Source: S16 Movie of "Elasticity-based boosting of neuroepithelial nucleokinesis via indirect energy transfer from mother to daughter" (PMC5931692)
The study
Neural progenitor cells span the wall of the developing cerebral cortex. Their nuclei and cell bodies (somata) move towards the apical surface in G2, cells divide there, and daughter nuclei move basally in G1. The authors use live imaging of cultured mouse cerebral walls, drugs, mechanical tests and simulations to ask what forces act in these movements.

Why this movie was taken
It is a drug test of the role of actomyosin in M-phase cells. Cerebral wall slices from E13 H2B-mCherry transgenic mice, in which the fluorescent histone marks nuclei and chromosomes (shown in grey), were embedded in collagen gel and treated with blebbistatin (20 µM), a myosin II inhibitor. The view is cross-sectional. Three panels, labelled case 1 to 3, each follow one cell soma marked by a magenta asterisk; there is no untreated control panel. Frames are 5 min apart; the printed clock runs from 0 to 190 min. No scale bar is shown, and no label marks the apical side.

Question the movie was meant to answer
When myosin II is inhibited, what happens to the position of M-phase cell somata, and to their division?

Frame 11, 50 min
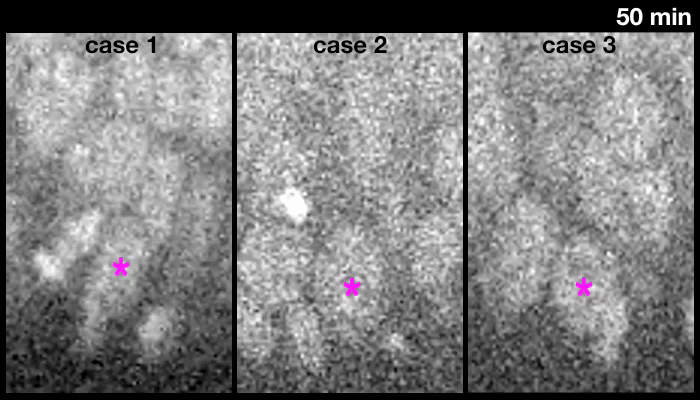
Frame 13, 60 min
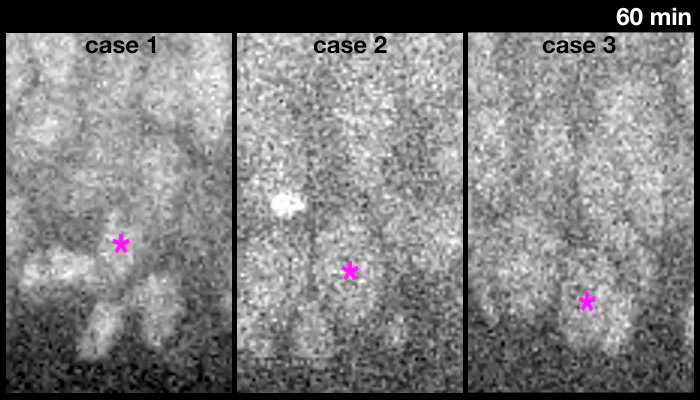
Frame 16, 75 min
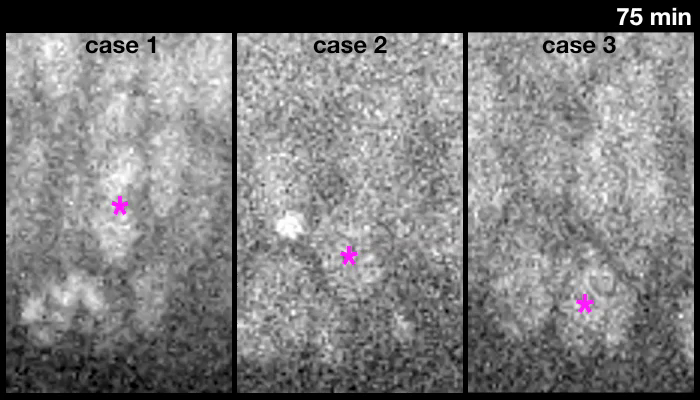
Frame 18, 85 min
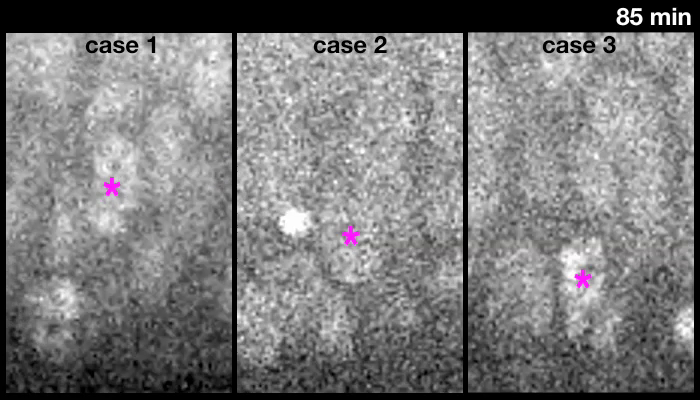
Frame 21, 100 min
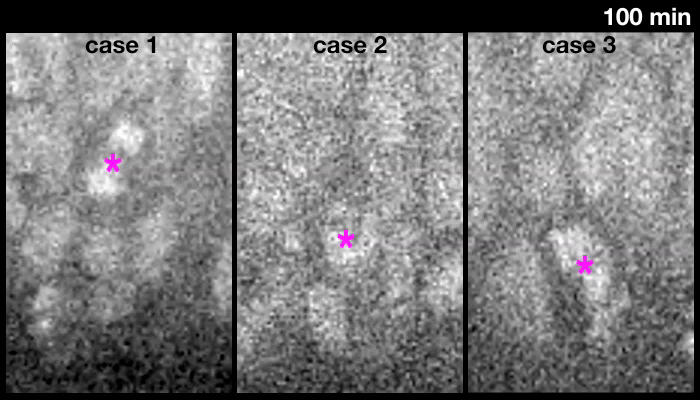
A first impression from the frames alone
An M-phase neighbour seems to travel apically and stay condensed for about 80 min, in the same tissue where the followed soma slips basally. Seen: condensed chromatin appears set back from the margin at 40-45 min, level with or basal to the followed nucleus. It then shifts apically at nearly every step as a ragged band, clumps and two ring-like profiles. A plate forms at the same lateral position at the margin at 110 min and splits by 125 min. The notes treat these stages as possibly different cells. If they are one cell, its prometaphase was also greatly prolonged, and its condensed chromatin moved apically while myosin II was inhibited. Blebbistatin would then not simply push M-phase somata basally. It might uncouple them, so that some gain and some lose the surface. Continuity is inferred, and the signal is weakest at 90-105 min.

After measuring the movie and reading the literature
One drug-treated dividing neighbour still reaches the surface
In mouse brain tissue with its myosin motor blocked, one cell (1 of the 4 dividing cells that could be followed) appears to have moved about 10 micrometres towards the apical surface with its chromosomes already packed and then divided near it, while the cell beside it slipped away; why it did so is untested, and its roughly 80-minute division is not clearly abnormal.

What cannot be tested here comes first. There is no z-stack, no matched untreated cross-section and no membrane label, so continuity of the neighbour is inferred and the cause of its movement is untested. The one suitable untreated control, S1, did not show condensed chromatin travelling 10 um (0 of 1).

Progenitors of the mouse cortex normally divide at the apical surface. The movie shows three marked cells that bounce basally when myosin II is blocked. In case 1 an unmarked mitotic neighbour does the opposite: 1 of 4 followed mitoses, not a frequency.

Seen: its condensed chromatin lies about 15 um above the authors' apical line at 40 min and about 5.5 um above it at 80 min, then stays there (scale estimated from Fig 4F). A plate at 110-120 min splits by 125-130 min. During 45-75 min the followed soma moved the other way, and axial drift is negligible, so the descent is not a panel movement.

I judge it one cell at 0.8. Steps are at most about 2.3 um, bright material is present at one spot in every frame from 85 to 110 min, and signal at 65 and 75-85 min resembles that of the plate. Ring, vertical bar and horizontal plate fit a turning disc; an untreated cell in S21 goes from plate to ring in 5 min. Against this, signal falls to half or less at 90-100 min and is low at 45-55 and 70 min, the chromatin is often paired, and a faint nucleus lies basal to it at 95-110 min. Two successive cells remains possible.

'Greatly prolonged' is not supported. The neighbour's 80-85 min lies within the three marked cells (about 55-100 min by eye) and at the upper end of the untreated clones in Fig 4D (about 65-80 min). It is longer than S1 (45-50 min), so modest lengthening is not excluded.

Apical movement in the drug is already plotted for G2 somata in cases 2 and 3, and S3C Fig shows surface and ectopic mitoses together. The followed case 1 soma made most of its basal move while labelled G2, so the pair is not two M-phase cells diverging. Zebrafish retina gave the opposite result, with no rapid apical migration under inhibitors. What remains new is one track. 'Uncoupling', incomplete drug action and neighbour exchange all fit it. The test is depth against time from condensation for all mitoses, in treated and DMSO slices with membrane label.

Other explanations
1. Two cells: an early mitosis ends as two daughter nuclei (ring profiles, 80-90 min) and a second cell makes the plate. For: signal dip, paired masses, faint basal nucleus at 95-110. Against: unchanged position, no large uncondensed G2 nucleus seen before the plate. About 0.17.
2. Tilt, focus or drift alone. Against: the followed soma moves basally at the same time and axial shift is <=0.1 px. About 0.03.
The next three are compatible with one cell. 3. Incomplete or uneven drug effect: the time of drug addition was not found in the passages read; cannot be excluded. 4. Neighbour exchange under crowding: fits the simultaneous opposite paths in 1 of 1 pair examined, no control; about 0.1. 5. Mitosis lengthened by drug or light: not needed, not excluded without matched controls.

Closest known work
Nearest: PMC5931692 (opened), same data. It shows basal bouncing in 3 chosen cells, and surface and ectopic mitoses together in S3C. Left as new: one track of a treated cell that gains the surface with condensed chromatin (n=1).
PMC2791877 (opened, excerpts): zebrafish retina, blebbistatin 100 uM or BDM; nuclear motion greatly reduced, no rapid apical migration. Different organism and dose; speaks against apical motion without myosin II.
PMC7342018 (opened, excerpts): fly wing disc; Rho kinase and Diaphanous needed for efficient apical nuclear movement at mitosis. Different tissue.
PMC5110243 (opened, excerpts): plate reorientation and mitotic phase lengths in live apical progenitors; no drug.
PMC4999518 (abstract opening only): NDE1, a dynein regulator, in apical migration and G2-to-M in rat. From memory, not opened: Tsai et al. 2010, blebbistatin-insensitive apical migration in rat cortex; Spear and Erickson 2012, two-step apical movement.

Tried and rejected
Window tracking picked up the followed nucleus at 50-60 and 75 min, so component centroids were used. Drift and repeated frames tested and rejected for case 1. S6 starts already in mitosis, so does not test depth at entry. S14 has F-actin only. S3 decoded to 5 frames and was not viewed. A bright spot near the later path at 30 min (65,193) is absent at 35 min; the start of condensation is therefore uncertain by about 10 min. No matched DMSO cross-sectional movie exists to open.

